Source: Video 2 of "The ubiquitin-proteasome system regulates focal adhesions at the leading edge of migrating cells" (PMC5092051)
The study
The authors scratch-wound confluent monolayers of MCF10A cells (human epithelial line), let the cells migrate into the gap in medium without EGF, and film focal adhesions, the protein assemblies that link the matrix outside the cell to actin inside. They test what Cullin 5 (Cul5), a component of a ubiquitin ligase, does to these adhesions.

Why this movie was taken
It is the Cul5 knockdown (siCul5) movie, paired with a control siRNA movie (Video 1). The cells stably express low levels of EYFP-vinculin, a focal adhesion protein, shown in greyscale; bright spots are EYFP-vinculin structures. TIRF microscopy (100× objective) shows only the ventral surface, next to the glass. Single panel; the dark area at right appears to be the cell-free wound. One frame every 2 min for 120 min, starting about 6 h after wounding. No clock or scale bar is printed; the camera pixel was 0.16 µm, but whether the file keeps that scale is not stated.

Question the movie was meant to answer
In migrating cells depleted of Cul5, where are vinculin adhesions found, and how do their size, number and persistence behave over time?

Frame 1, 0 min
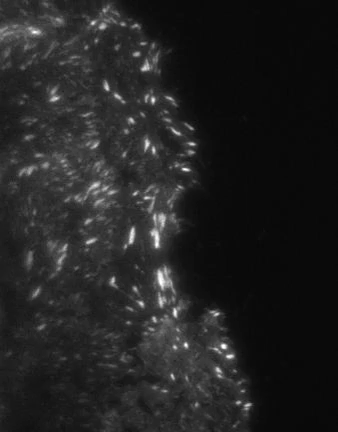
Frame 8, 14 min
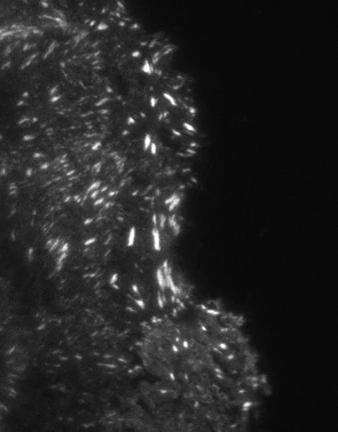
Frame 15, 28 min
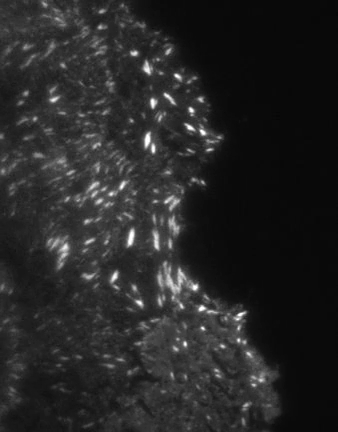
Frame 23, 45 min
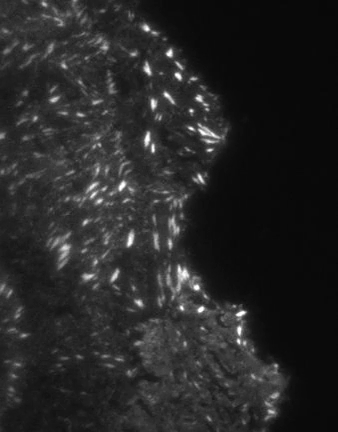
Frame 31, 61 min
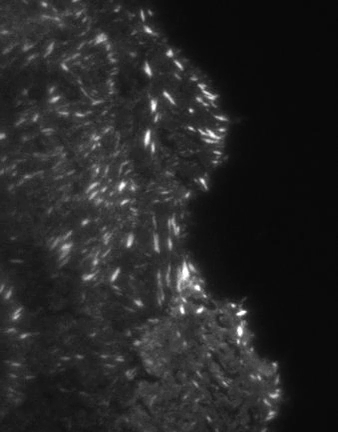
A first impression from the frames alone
End-to-end adhesion pairs share a fate, as if each pair sits on one actin bundle. Seen: the concave stretch has two groups of long adhesions facing each other across a short gap and falling into roughly matching columns. In the outer of the two inner columns, the upper and lower members fade together (about 77-94 min). In the neighbouring column, both members survive and thin together, almost joining into one line by 85-120 min. Known: a stress fibre anchored at both ends loads its two adhesions equally. Inference: each column may be one mechanical unit, or two neighbouring cells pulling in series across a junction, so a decision to keep or lose grip is made per bundle rather than per adhesion. Earlier notes call the loss selective; paired loss would be a rule for that selection.

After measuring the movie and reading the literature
One adhesion pair fades together; others do not
At a concave wound edge, one of three columns of facing cell grip points dims nearly in step while its two halves slide together into one faint line, but the neighbouring columns and aligned grip points in general do not share their timing.

The proposal was that adhesions facing each other end to end across the concave edge share a fate because each pair sits on one actin bundle. The tests that would settle this, labelled actin, a junction marker and cutting a bundle, cannot be run on this movie. The test that can be run, whether collinear pairs are more synchronous than others, came out against the rule.

Synchronous fading is seen in 1 of 3 columns. In the inner column, upper and lower adhesions reach half intensity by frames 19-21 and their rates of change correlate at 0.83, similarly early and late. Each is the other's best match among 161 tracks, and removing the mean of seven neighbouring adhesions leaves the coupling intact (0.87). Their facing tips close from 22 to 4 pixels and a faint vinculin line fills the gap while a parallel control line stays flat.

This case has limits. The pair was picked by eye, its correlation falls to 0.56 with lighter smoothing, and 0.4-2.2% of pairs do as well. Some distant, unrelated adhesions correlate at 0.91. The second lower piece of the same column follows about 8 minutes late.

The outer column fails. Its lower adhesion half-fades thirty minutes before its upper one, which assembles late; their correlation is 0.19. Both tracks end within three frames, which is what the reader saw, but a non-collinear neighbour ends then too. The far-left column shows no coupling (0.05, 0.14).

Across the movie, collinear pairs are not more synchronous than other pairs (0.11, 0.03, 0.07 against 0.21, 0.03, 0.09), while two halves of one adhesion give 0.81. Collinear pairs do approach each other more often (24 of 67 against 98 of 737), but those that approach fade no more together (mean r 0.07). The one control movie shows no excess, with few pairs.

The best account is a single shortening bundle in the inner column (about 60%), with causal coupling of its ends less likely (about 35%), and ordinary regional turnover of an old front elsewhere. The role of Cul5 is untested.

The paper's figures with this assay, all opened, treat adhesions one at a time. The nearest opened paper describes Drosophila stress fibres contracting from both ends until they vanish. What is left as new is one example of a known kind and a negative result for the rule.

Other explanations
1. Regional loss behind an advancing edge. For: six of ten measured structures half-fade at frames 19-21, in all three columns; non-collinear adhesions correlate up to 0.78-0.84; no collinear excess. Against, inner column only: coupling survives removal of the local mean, and regional loss does not predict convergence or the gap line. Best account of the outer column's late joint loss (about 75%); about 25% for the inner column.
2. Chance resemblance of two slow fading curves. For: smooth 60-frame traces; 0.4-2.2% of pairs do as well, and several pairs were inspected. Against: mutual best match, convergence. About 15% for the synchrony alone.
3. One fragmented long adhesion or a matrix-fibril track, without tension coupling. For: the thin final line. Against: separate large pieces at the start that move inward. About 15%.
4. Two cells in series across a junction. No marker and no clear boundary in the gap; untestable here; overlaps the main explanation (about 15%).
5. Artefact of bleaching, focus, drift or saturation. Field mean steady, shifts zero, r 0.76 in the later, dimmer half. Early saturation does flatten the initial plateaus. Under 5%.

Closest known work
Nearest, PMC8610420 (opened in passages; Drosophila follicle cells). Same: several adhesions along one stress fibre; when migration is blocked, fibres "contract from both ends toward the center and disappear"; sliding terminal adhesions. Differs: other tissue, actomyosin imaged, no fading-synchrony test in the passages read. Left as new: one unlabelled example in a Cul5-depleted MCF10A front, and a negative test of paired fate.
PMC4714978 (opened in passages; U2OS). Same: ventral stress fibres with an aligned adhesion at both ends, under myosin tension. Differs: no pairwise fading test in the passages read.
PMC11217342 (abstract only): sliding and disassembly of single adhesions with local contractility.
PMC12527913, PMC10482382 (abstracts only): cable-like or purse-string modes at concave edges; no adhesion pairs.

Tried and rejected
Raw intensity correlations are high almost everywhere (up to 0.98), so were not used. Fast fluctuations with the common mode removed were weak (inner pair 0.31). End-time differences of lost adhesions: collinear 10.5 frames (n 17), parallel 9.9, other 10.5: no effect. Convergence as a predictor of shared fading failed; the excess of converging collinear pairs is partly geometric, since sliding along the long axis changes their spacing most. The orientation filter dropped the outer lower member, so that column was judged from its own traces. Geometric collinearity dilutes rare true pairs, so coupling limited to a small minority would be missed. An earlier count of five of ten half-fades at frames 19-21 is corrected to six.

